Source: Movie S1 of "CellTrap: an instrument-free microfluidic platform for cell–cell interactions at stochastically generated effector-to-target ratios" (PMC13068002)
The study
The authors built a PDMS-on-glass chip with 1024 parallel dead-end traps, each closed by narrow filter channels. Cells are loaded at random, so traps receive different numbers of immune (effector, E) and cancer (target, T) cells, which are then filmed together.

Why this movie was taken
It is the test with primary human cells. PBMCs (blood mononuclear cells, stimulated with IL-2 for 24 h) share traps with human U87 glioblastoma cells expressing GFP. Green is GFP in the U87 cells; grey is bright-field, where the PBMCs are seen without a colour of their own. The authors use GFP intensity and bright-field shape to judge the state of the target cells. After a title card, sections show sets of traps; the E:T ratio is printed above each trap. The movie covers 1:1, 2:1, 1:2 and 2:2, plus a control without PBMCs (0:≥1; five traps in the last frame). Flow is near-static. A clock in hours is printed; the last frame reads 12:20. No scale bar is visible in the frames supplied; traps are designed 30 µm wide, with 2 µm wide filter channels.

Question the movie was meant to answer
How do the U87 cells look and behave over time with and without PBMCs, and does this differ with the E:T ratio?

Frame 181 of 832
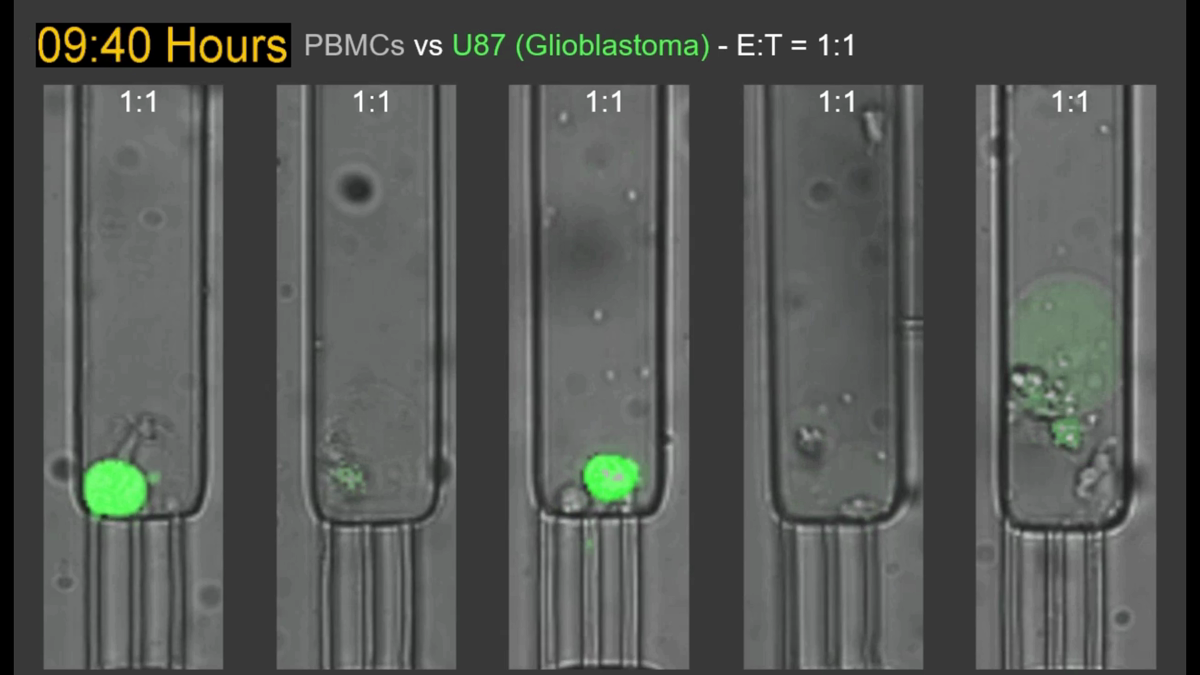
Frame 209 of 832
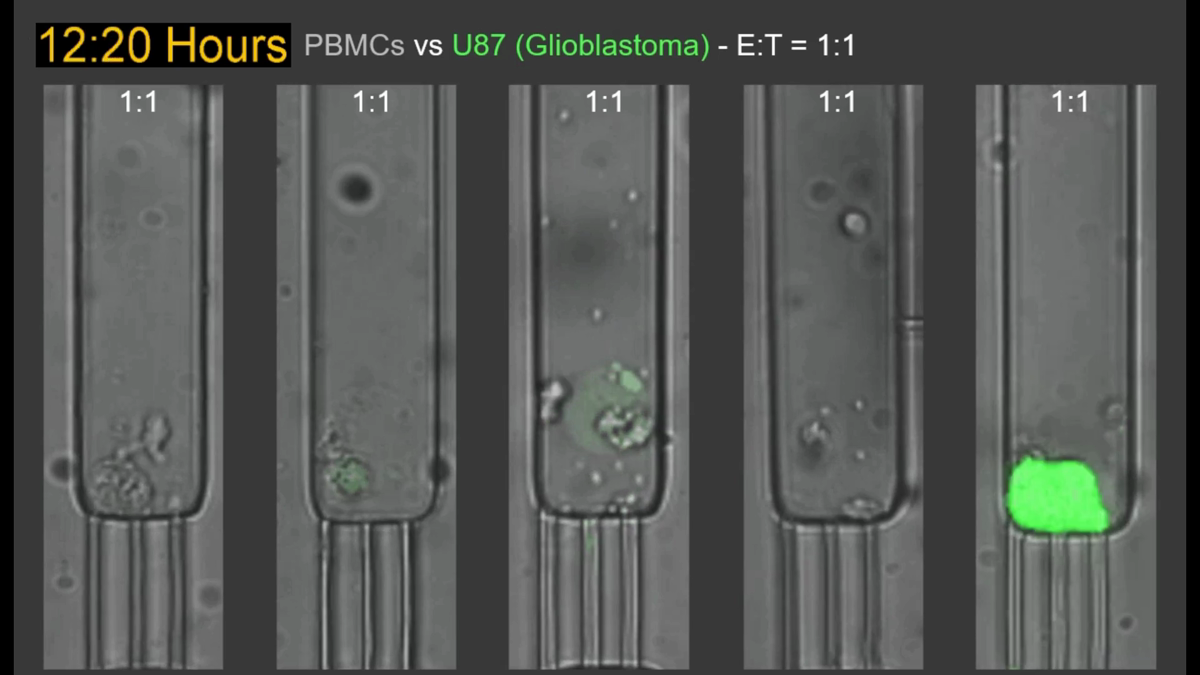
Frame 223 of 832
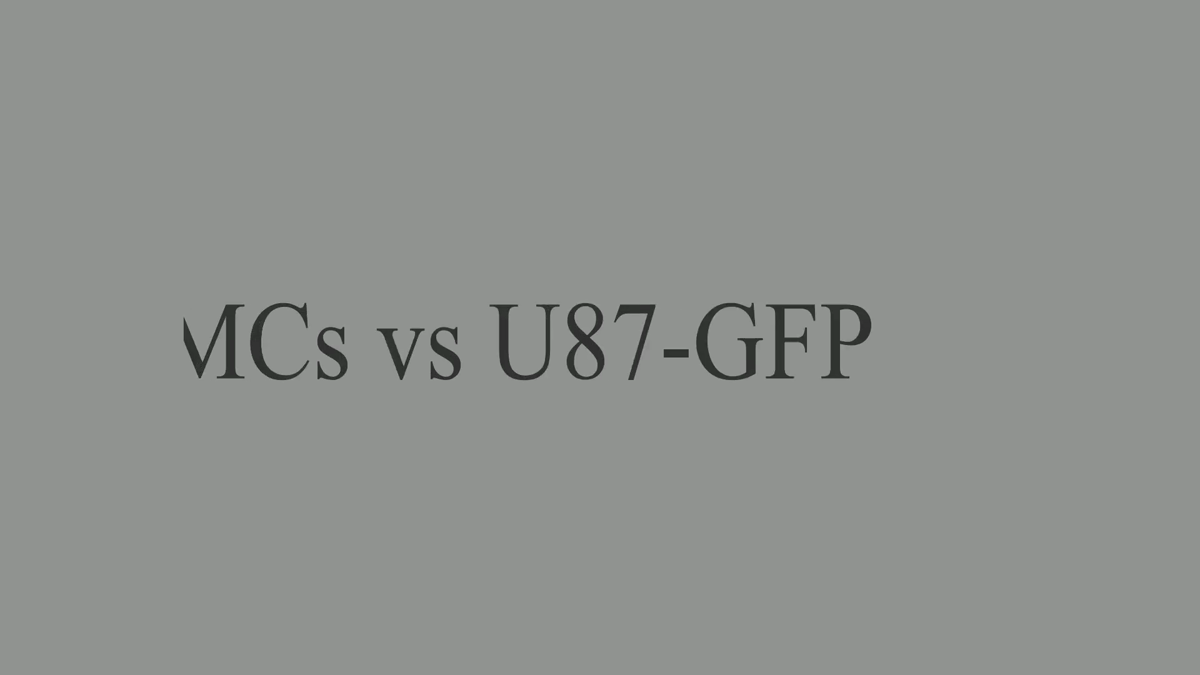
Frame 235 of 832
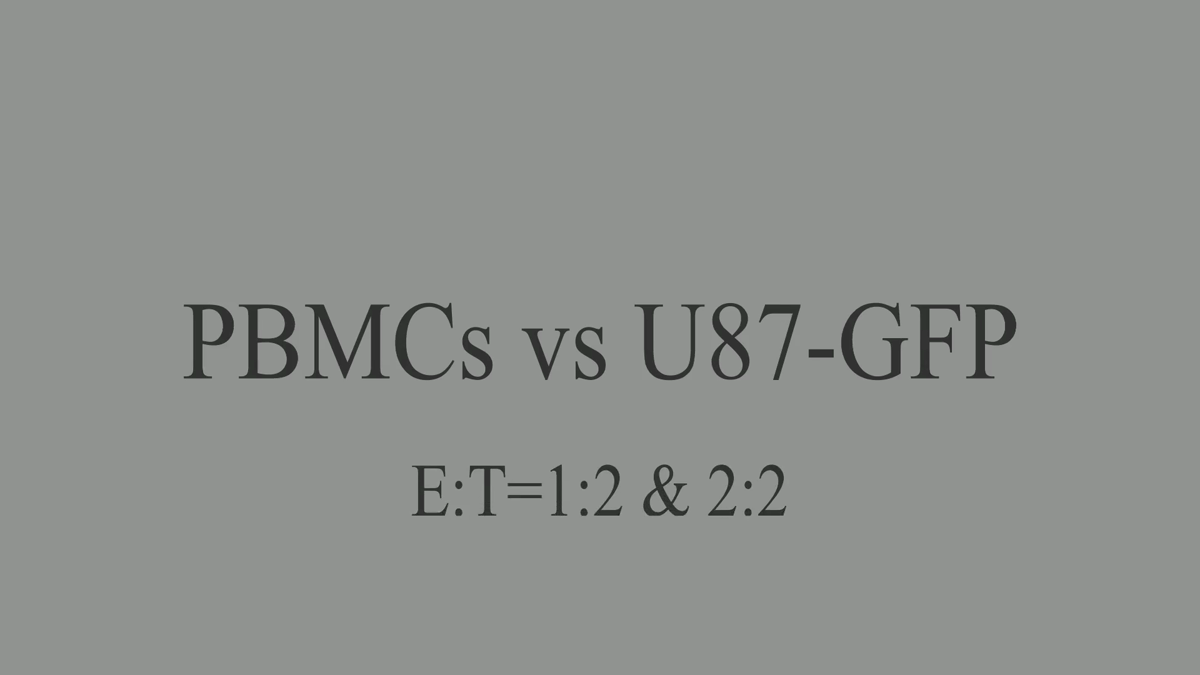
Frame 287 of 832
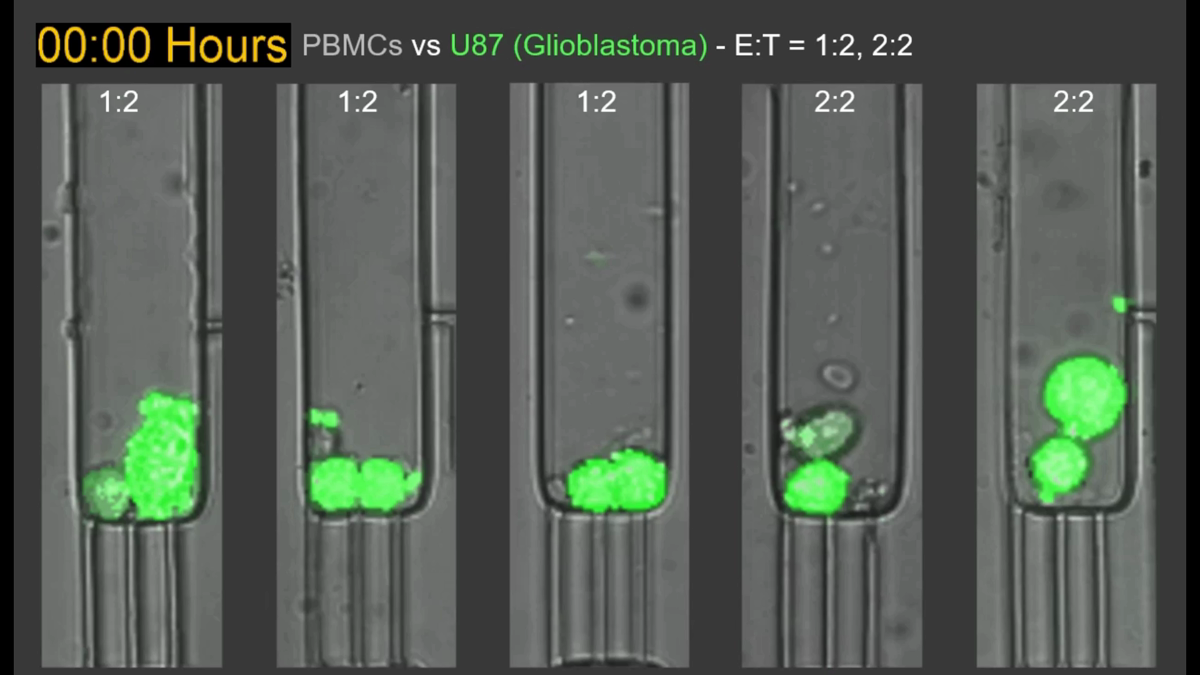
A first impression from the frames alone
Dying U87 cells often form one clear balloon with the granular body left at one pole. Seen: a smooth GFP-filled sphere sits beside or around an off-centre clump of granular, refractile material in the fifth 1:1 trap at 07:00, the third at 11:40, the first 2:2 trap at 05:00 and the third 1:2 trap at 12:20. Inference: the membrane may detach from the cortex as one giant bleb while nucleus and organelles stay behind, as in oncosis, pyroptosis or secondary necrosis rather than simple apoptotic fragmentation. The balloon's direction could record where the membrane was hit or where the cortex failed, which nobody has measured here.

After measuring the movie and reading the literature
Killed glioblastoma cells balloon, leaving contents at one side
In traps shared with blood immune cells, 9 of 14 dying glioblastoma cells that were followed blew up within about 20-80 minutes into one smooth fluorescent balloon with their grainy contents bunched off-centre; most then faded over hours.

What cannot be tested comes first: the movie has no nuclear, actin, caspase, gasdermin or permeability reporter and no 3D, so the death pathway stays open.

The first reader saw something real. In traps with PBMCs, dying U87 cells often turn into a smooth, pale-green sphere with refractile granular material off-centre. More traps strengthened it: 9 of 14 deaths followed frame by frame end this way, including 1:1 t2, 2:2 t5, 2:1 t3 and 2:1 t5. Five do not. One makes several blebs round a central clump, one a pair of lobes, one loses GFP without swelling, one swells with weak polarity and one does not enlarge. The classes were scored by eye; an automatic texture offset did not separate them cleanly.

Swelling takes about 20-80 minutes. Projected area rose in 10 of 11 measured events, mostly 1.4-2.2-fold. The largest balloons are flattened by the trap walls. Most then fade: in 1:1 t5 green falls from 77 to 29 at nearly constant area. Bleaching alone is a poor explanation, since one balloon keeps 87% of its green over 9.5 h. Trap fluid brightens briefly at swelling, consistent with GFP escape but not proof. No balloon is visible in five PBMC-free traps on the supplied sheet, and the NK92 movie shows the same form in at least five traps. An unlabelled cell in 2:1 t4 also carries a clear bubble on a granular body, so the shape may not be specific to U87.

The clump is not merely a neighbouring PBMC, which is separately visible in four traps. The simplest reading is lytic death: soluble cytosol fills one giant bleb while insoluble contents stay behind. Hours of blebbing beforehand in some cells favour secondary necrosis after apoptosis. GSDME pyroptosis cannot be claimed; human glioblastoma reportedly responds weakly, and explosive swelling is not specific to it.

The idea that direction records the hit site is not supported. By eye the effector lies opposite the balloon in four of nine cases, on its side in one, and is unclear in four. In one cell the body moves round the balloon within about two hours.

The paper already reports 'structural bloating' and a bloated cell that then loses fluorescence, with the movie legend calling it apoptosis. Fig. 3 does not quantify shape. Ballooning is a familiar feature of lytic death. What remains is a clear new example and a caution: GFP loss may time leakage, and may lag death.

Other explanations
1. Clump is only an adjacent PBMC or debris in every case: about 5%. The PBMC is separately visible in 1:1 t2, 1:1 t5, 2:2 t5 and 2:1 t5; other clumps may include a PBMC.
2. GSDME pyroptosis as main driver: about 20%, untested. Human glioblastoma cells reportedly respond weakly; a review describes GSDMD pyroptosis as flattened with minimal swelling.
3. Direct perforin lysis or necroptosis-like osmotic swelling: about 20%, untested; a check assigns explosive extension to MLKL death.
4. Direction records the hit site: about 5%. No angle test was completed. By eye the effector or refractile cell lies opposite the balloon in 4 of 9 (1:1 t5, 2:2 t4a, 2:2 t5, 2:1 t5), on its side in 1 (1:1 t2), unclear in 4. In 2:2 t4b the body moves round the balloon between f335 and f355, about 2 h, so a later angle is not a stable record. A floor below most cells would bias balloons upwards.
5. Confinement or phototoxicity alone: about 5%; no balloon seen in the 5 PBMC-free traps.

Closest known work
Nearest opened: PMC13068002 (source): same cells, bloating then GFP loss. Left as new: the off-centre body in 9 of 14 deaths, area change, and sealed versus leaky balloons.
PMC5752838 (opened): review; pyroptotic-like secondary necrosis through DFNA5/GSDME after apoptosis, explosive extension in necroptosis. Same class of event; not this immune-cell setting.
PMC12182582 (opened): GSDME in glioblastoma, bubble-like protrusions scored after raptinal, weak response in human lines (abstract). Drug, not immune killing.
Abstracts only: PMC7870965 and PMC6389936, balloon-like bubbling or large bubbles in GSDME pyroptosis; PMC8293990, swelling and blebbing in pyroptotic astrocytes tied to osmotic pressure and cytoskeleton depolymerisation; PMC5562680, NK-92MI killing in PDMS microwells.

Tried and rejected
Automated balloon direction: values span -180 to 143 degrees; some bodies mis-segmented or cropped, so no statistic was run. The texture offset did not separate scored from non-scored cells (2:1 t2 0.43, 1:1 t4 0.35). Call-30 area ratios dropped because the crop cut cells; call-37 areas used. Fixed-box decay for 1:1 t5 missed the balloon; call-25 mask means used. Call-25 lumen column is unreliable where cells cross it. GFP conservation not attempted because of saturation. Held frames (each clock step lasts 2-4 kept or skipped frames) and the loop back to time zero at f209 in 1:1 t5 were not counted as biology.

